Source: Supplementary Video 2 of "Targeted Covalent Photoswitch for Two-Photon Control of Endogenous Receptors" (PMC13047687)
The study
The authors make TCP2P, a light-switchable glutamate compound designed to attach covalently to the neurons' own ionotropic glutamate receptors, without genetic modification. They test whether one-photon light or two-photon excitation (2PE, pulsed near-infrared laser) can be used with it to control neuronal activity.

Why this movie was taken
It belongs to the 2PE tests. Cultured, untransfected primary hippocampal neurons (species not stated in the main text) were loaded with the calcium dye OGB-1AM (brighter when calcium rises), incubated with TCP2P and washed. They were imaged on a confocal microscope (488 nm excitation, 510 nm emission) with a tunable femtosecond pulsed laser. Single panel, shown in pseudocolour; the scale is not given, but black/blue is presumably low and green/yellow/red high fluorescence. A yellow "760" in the top left corner of some frames presumably marks 2PE at 760 nm. Frame interval, total duration and scale bar are not given.

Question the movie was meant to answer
Does calcium-dependent fluorescence in these neurons change with 760 nm two-photon illumination, and if so in which cells, when and for how long?

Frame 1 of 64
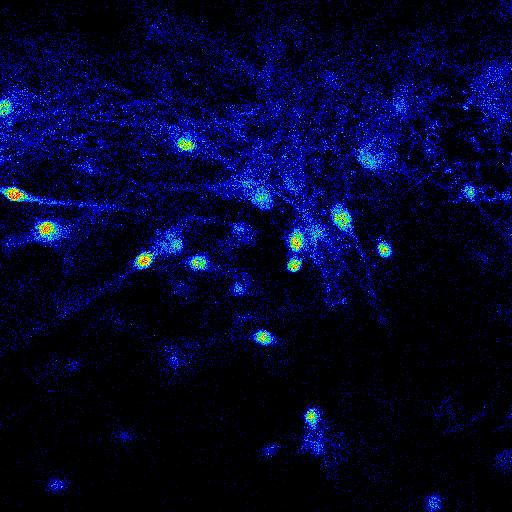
These are cultured hippocampal neurons, with their own ionotropic glutamate receptors on soma and dendrites. Normally, released glutamate closes the receptor's ligand-binding clamshell and opens a cation channel. The resulting depolarisation opens voltage-gated calcium channels, and calcium also enters directly through NMDA and some other receptor types. Pumps and exchangers then clear it. TCP2P is meant to bypass the synapse: tethered to the receptor, it should change shape on absorbing light and deliver its glutamate to the binding site. The test is whether 760 nm two-photon absorption does this well enough to raise calcium, reported by OGB-1.

No 760 mark is present, so this is presumably the pre-stimulation baseline. Around a dozen compact somata hold strong OGB-1 signal, and a few extend a tapering process, as expected of neurons. Larger, diffuse, dimmer bodies and the hazy mesh between them are probably out-of-focus neurons, neurites or glia, since the AM dye loads cells without regard to type. OGB-1 binds calcium tightly enough to fluoresce at resting levels, and it is not ratiometric, so a brighter soma may simply hold more dye or lie nearer focus. One frame cannot show who is active; each cell must be compared with itself.

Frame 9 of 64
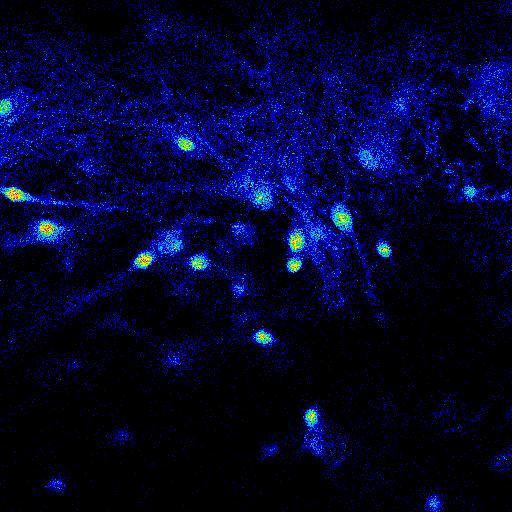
The neurons stay at rest through this stretch. Nearly every soma, compared with itself, keeps its OGB-1 signal within frame-to-frame noise, and neither the processes nor the hazy mesh brighten, so resting calcium entry and extrusion appear balanced. Only the bright soma low in the field flickers up by about a fifth at frames 6 and 8, returning each time; this could be a small spontaneous transient or noise. No 760 mark has appeared, so this still reads as baseline.

The steadiness is useful in two ways. Hippocampal cultures often fire spontaneous synchronous bursts, which would show as a shared calcium rise, and none is visible here; the network is either quiet or its bursts fall between samples, since the frame interval is unknown. Also, neither the attached TCP2P nor the 488 nm scanning light is producing a visible, progressive calcium rise, although weak receptor activation below the dye's detection limit, or a constant level already present at the start, cannot be excluded. Bleaching is not obvious either, so a later change would stand out against a stable reference.

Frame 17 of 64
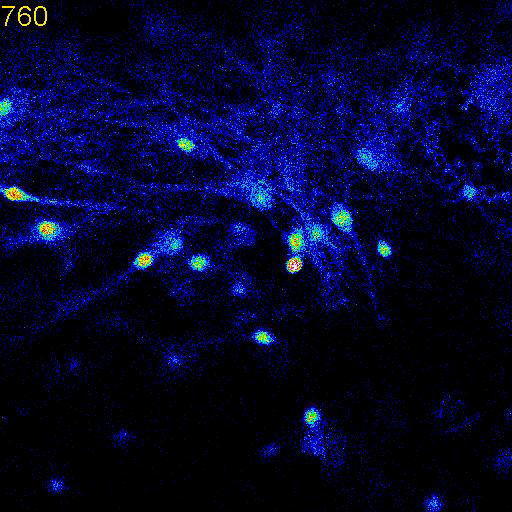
One neuron has now responded strongly. The 760 mark appears at frame 15 with every soma still at rest; one frame later, at frame 16, the lower soma of the touching central pair jumps from its steady resting level to the top of the display range, and it stays there at frame 17. This abrupt OGB-1 rise is what would be expected if two-photon absorption switched TCP2P on its glutamate receptors, with cation entry depolarising the cell and voltage-gated channels probably adding calcium.

A dim soma just beside the pair also starts to rise, by about a quarter at frame 17, which is more than its baseline noise. The upper soma of the pair stays near baseline, as do most others, so neither a network burst nor glutamate spilling widely is evident. The selectivity may mean the laser was aimed at this cell, since two-photon excitation is confined to its focus; differences in receptor labelling could also contribute. Direct two-photon excitation of the dye should brighten every loaded cell that the laser scans, so it fits only if the beam was parked on this one. Laser injury remains possible; recovery after illumination would help separate it.

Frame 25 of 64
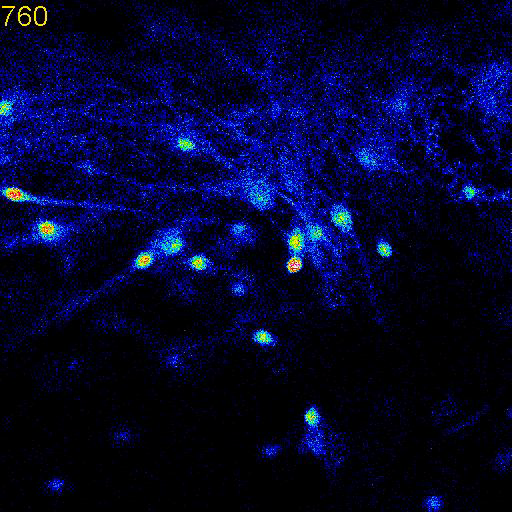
The responding neuron holds its calcium high while the 760 mark stays on: the lower soma of the touching pair remains near the top of the display through frame 25. A single brief burst would be expected to start falling as pumps and exchangers clear calcium, if these frames span several seconds. The plateau therefore suggests that entry continues, either because the laser keeps re-exciting TCP2P or because the active form outlasts the light; related tethered glutamate switches stay active for about ten minutes in the dark (PMC6385291). Display clipping, and OGB-1 nearing saturation, could hide a slow decline.

Other cells now join, at separate moments. The dim soma beside the pair peaks at frame 18, nearly half above rest, then eases. A dim soma to the left steps up within one frame at 18 and keeps the gain. The dim soma beside the left-hand bright neuron climbs over frames 19-23 to about half above rest and holds. The compact soma to the pair's left starts to creep upward, unevenly. The pair's upper soma still does not respond. Separate onsets under constant light fit cell-by-cell build-up of receptor drive or synaptic relay, not direct dye excitation.

The soma above and right of the pair and the isolated soma toward the upper left instead begin to dim slightly.

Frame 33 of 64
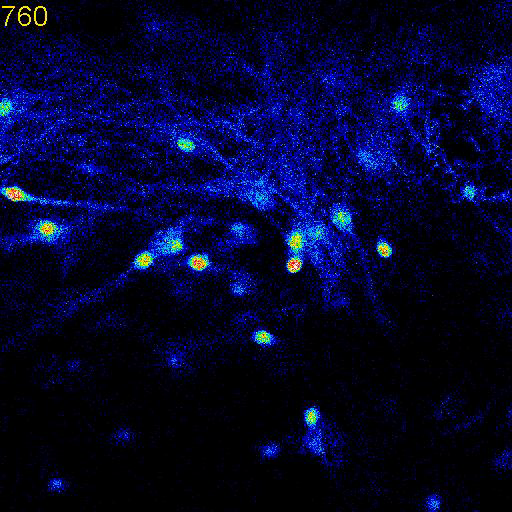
More neurons now raise their calcium while the 760 mark stays on, each at its own pace. The compact soma to the pair's left, already creeping up, climbs steeply from about frame 29. The small isolated soma to the right of the central pair rises from about frame 26, and a faint soma toward the upper right from about frame 28, doubling by frame 33. A beaded process beside that faint soma brightens in a step at frame 26; if it belongs to the same neuron, calcium rose in the dendrite first, as expected if receptors there admit or trigger it. A small soma further right behaves differently: it rises by nearly half at frames 28-30 and is back near rest by frame 33, so at least one cell can clear its calcium under continued illumination. A small dim soma low in the field rises slowly too.

These staggered rises do not look like a shared network burst. They may reflect active TCP2P building up to different degrees on each cell's receptors, later laser targeting, or synaptic drive from active neurons. The pair's upper soma still shows no clear rise despite touching the first responder, which argues against simple spread of glutamate or injury by proximity. The wider recruitment weakens my earlier suggestion that the laser was aimed at one cell only.

The first responder remains near the top of the display, while the dim soma beside the pair falls back toward rest.

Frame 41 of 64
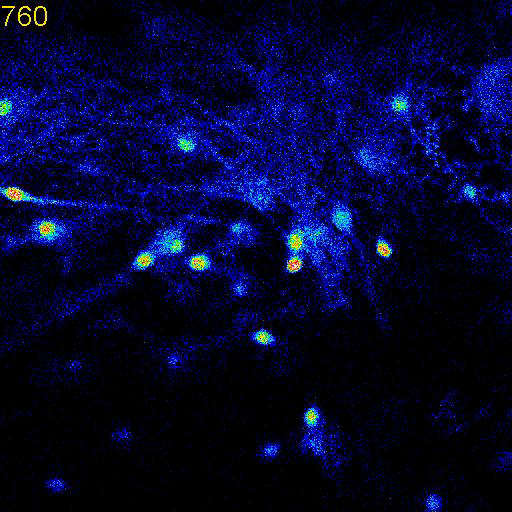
The neurons' calcium responses diverge over this stretch while the 760 mark stays on. The compact soma to the pair's left peaks at frames 33-35 and then drops within a frame or two, keeping about two thirds of its rise. The isolated soma to the right of the pair peaks at frame 35 and also slips back. The first responder is easing down slowly, keeping roughly four fifths of its rise at frame 41. Declines under constant light fit receptor desensitisation, calcium-channel inactivation or stronger extrusion; the 488 nm imaging light might also return some TCP2P to its inactive form, since blue-green light does this to related switches (PMC6385291).

Recruitment has not stopped. The faint soma toward the upper right levels off at about twice its resting signal. The bright soma low in the field starts to rise from about frame 34, unevenly, and the small dim soma near it reaches about double its starting level.

The soma above and right of the pair has now lost about a third of its starting signal, and the isolated upper-left soma about a fifth. Both losses began soon after the 760 mark appeared, yet other bright somata are unchanged, so uniform bleaching is unlikely; local laser bleaching, dye loss, falling calcium or a local focus change could explain them. The pair's upper soma remains almost unresponsive.

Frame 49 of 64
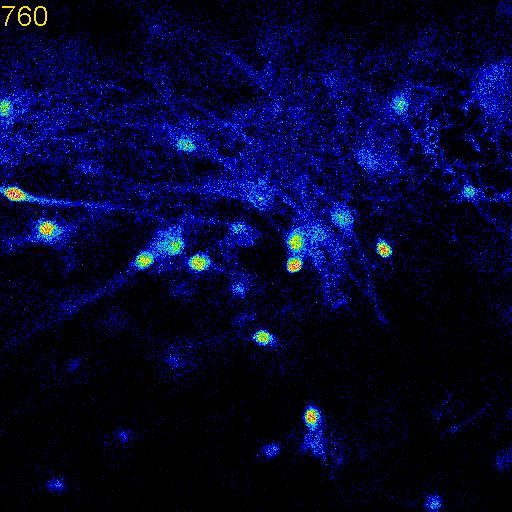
The neurons keep much of their raised calcium with the 760 mark still on, but the early responders are losing it. The first responder falls steadily to about two thirds of its rise by frame 49, and the isolated soma to its right has given back about a third of its own. Extrusion therefore slightly outpaces entry in both, probably as receptors desensitise or channels inactivate; clipping hid part of the first responder's earlier peak, so its true loss may be larger. The compact soma to the pair's left stays below its peak, and the faint upper-right soma drops modestly at frame 45 but remains well above rest.

The bright soma low in the field does the opposite. It climbs steadily and by frame 49 is about half above its starting level, a late response far from the pair while others decline. The soma between it and the pair gains slightly from about frame 41. Continued recruitment means that drive, direct or relayed, still acts this late.

The soma above and right of the pair and the isolated soma toward the upper left keep fading. Because some cells rise while others fade side by side, one focus shift or uniform bleaching cannot explain both. With no laser-off phase yet, sustained receptor activation and impaired calcium clearance after injury cannot be separated.

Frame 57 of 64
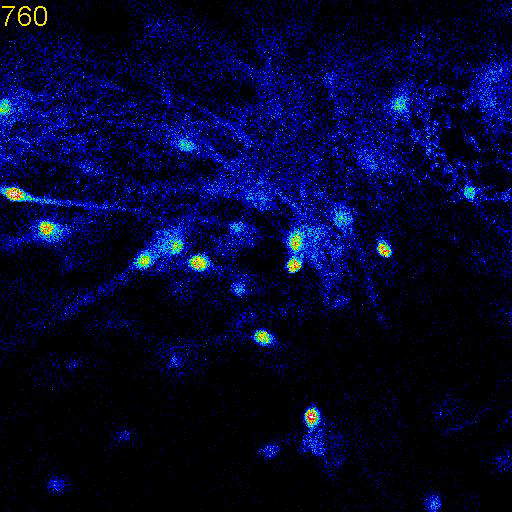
The first responder's calcium keeps easing down with the 760 mark still on. The lower soma of the pair, already declining at frame 49, falls further and by frame 57 holds a little under half of its rise. Extrusion outpaces entry as receptors desensitise or calcium channels inactivate, if the dye itself is not bleaching. Uniform bleaching is unlikely, because the low-lying soma climbs to its highest level, about 70% above its start, at frames 56-57.

The isolated soma to the right of the pair and the compact soma to its left stay roughly level, below their peaks but clearly above rest, and the faint upper-right soma also holds. The pair's upper soma still does not respond. No new cell is clearly recruited.

The fading somata, above and right of the pair and toward the upper left, have now lost nearly half of their starting signal. The first responder's sag is gradual, not the quick fall expected if drive ended at once, so it cannot yet show how the cells would recover without the laser.

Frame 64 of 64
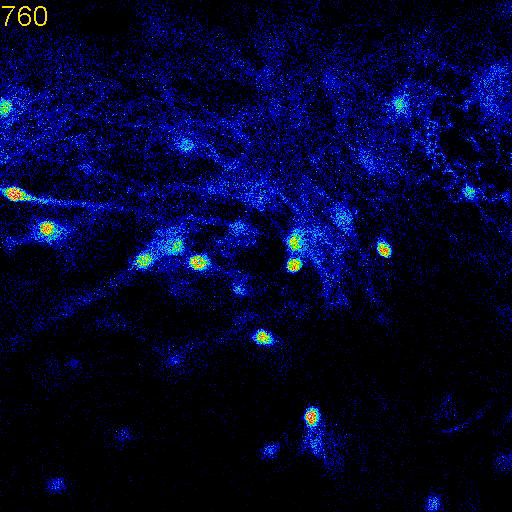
The neurons end the movie with calcium still raised in several cells and the 760 mark still on. The first responder has not settled: it goes on falling and by frame 64 keeps only about a third of its rise, so extrusion still outpaces entry there. The isolated soma to its right keeps about half of its rise and the compact soma to the pair's left about two thirds, both roughly level. The low-lying soma, the latest strong responder, has stopped climbing and stays about 60% above its start. The dim soma beside the pair ends below its starting level. The pair's upper soma never clearly responded, and no new cell is recruited.

Taken together, OGB-1 fluorescence rose in a minority of cells: abruptly in one, a frame after the 760 mark appeared, and later in others, some in steps and some gradually. One rise was brief; most partly persisted. That timing fits two-photon activation of TCP2P on native glutamate receptors, with some desensitisation or channel inactivation, and possibly synaptic relay. Because no laser-off phase or TCP2P-free control is shown, this movie cannot establish reversibility or exclude laser injury; direct dye excitation explains the staggered late rises poorly.

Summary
Hippocampal neurons keep resting calcium low by pumping it out. Glutamate receptor opening lets in cations, depolarises the cell and recruits voltage-gated calcium channels. TCP2P should supply that glutamate on light absorption, and OGB-1 reports the calcium. The neurons rested through frame 15, when the 760 mark appeared. At frame 16 the lower soma of the touching pair jumped to the top of the display. Others followed one by one: the dim soma beside the pair (frames 16-18, then falling back), a dim soma to its left (18), the dim soma beside the left-hand bright neuron (19-23), the compact soma to the pair's left (creeping up from about 21, steep from 29), the isolated soma to its right (26), the faint upper-right soma (28), and the low-lying soma (34, rising until about 56). A far-right soma rose only briefly, at frames 28-30. The compact and isolated somata slipped back after frame 35. The first responder declined slowly, to half its rise by about frame 55 and a third by frame 64. Entry probably outpaced extrusion, then partly weakened, although the 760 mark never went off.

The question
Mostly. Fluorescence changes after 760 nm illumination begins, in a minority: about ten of roughly two dozen distinguishable somata. Frame 16 against frame 15 shows the immediate rise in one soma; frames 23, 35 and 57 show later responders. Most rises last to the end at a reduced level; two are transient. Durations in seconds are unknown. The late rises are less securely tied to the light, since spontaneous or relayed activity could contribute. The paper's companion 380 nm movie shows a similar pattern: cells respond one after another once the light comes on, and many stay raised after the 380 mark goes off. The delays and persistence are therefore not peculiar to pulsed infrared light. Without a laser-off phase or a TCP2P-free control, this movie shows neither off-switching nor that TCP2P causes the rises. Laser injury remains possible. Direct dye excitation fits the staggered onsets poorly, since it should be immediate in every scanned cell.

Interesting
First, touching somata behaved differently: the lower jumped while the upper barely changed. This could reflect receptor number, TCP2P labelling or laser position. I am confident of the difference, not its cause. Recording currents from both under matched illumination, then staining for receptors, would test it.

Second, later responders rose separately over some 20 frames, and most early ones lay nearer the first responder than most late ones. Active TCP2P may accumulate to a cell-specific threshold, or synapses may relay activity. I am confident of the stagger, less of the spatial trend. Tetrodotoxin would test whether spikes relay it, AMPA and NMDA receptor blockers whether receptors are needed, and varied laser power whether dose sets the delay.

Third, signals fell under continued illumination in two ways. Several responders partly reversed, while the soma above and right of the pair, the upper-left soma and some hazy cells lost a third to a half of their signal without having risen, starting soon after the 760 mark appeared. Desensitisation, or 488 nm light returning TCP2P to its inactive form, could explain the former. Local laser bleaching, dye loss or a local focus change may explain the latter; neighbouring somata that held steady argue against uniform bleaching. My confidence in the causes is low. Z-stacks, a ratiometric dye, blocking AMPA receptor desensitisation with cyclothiazide and lower 488 nm power would separate these.

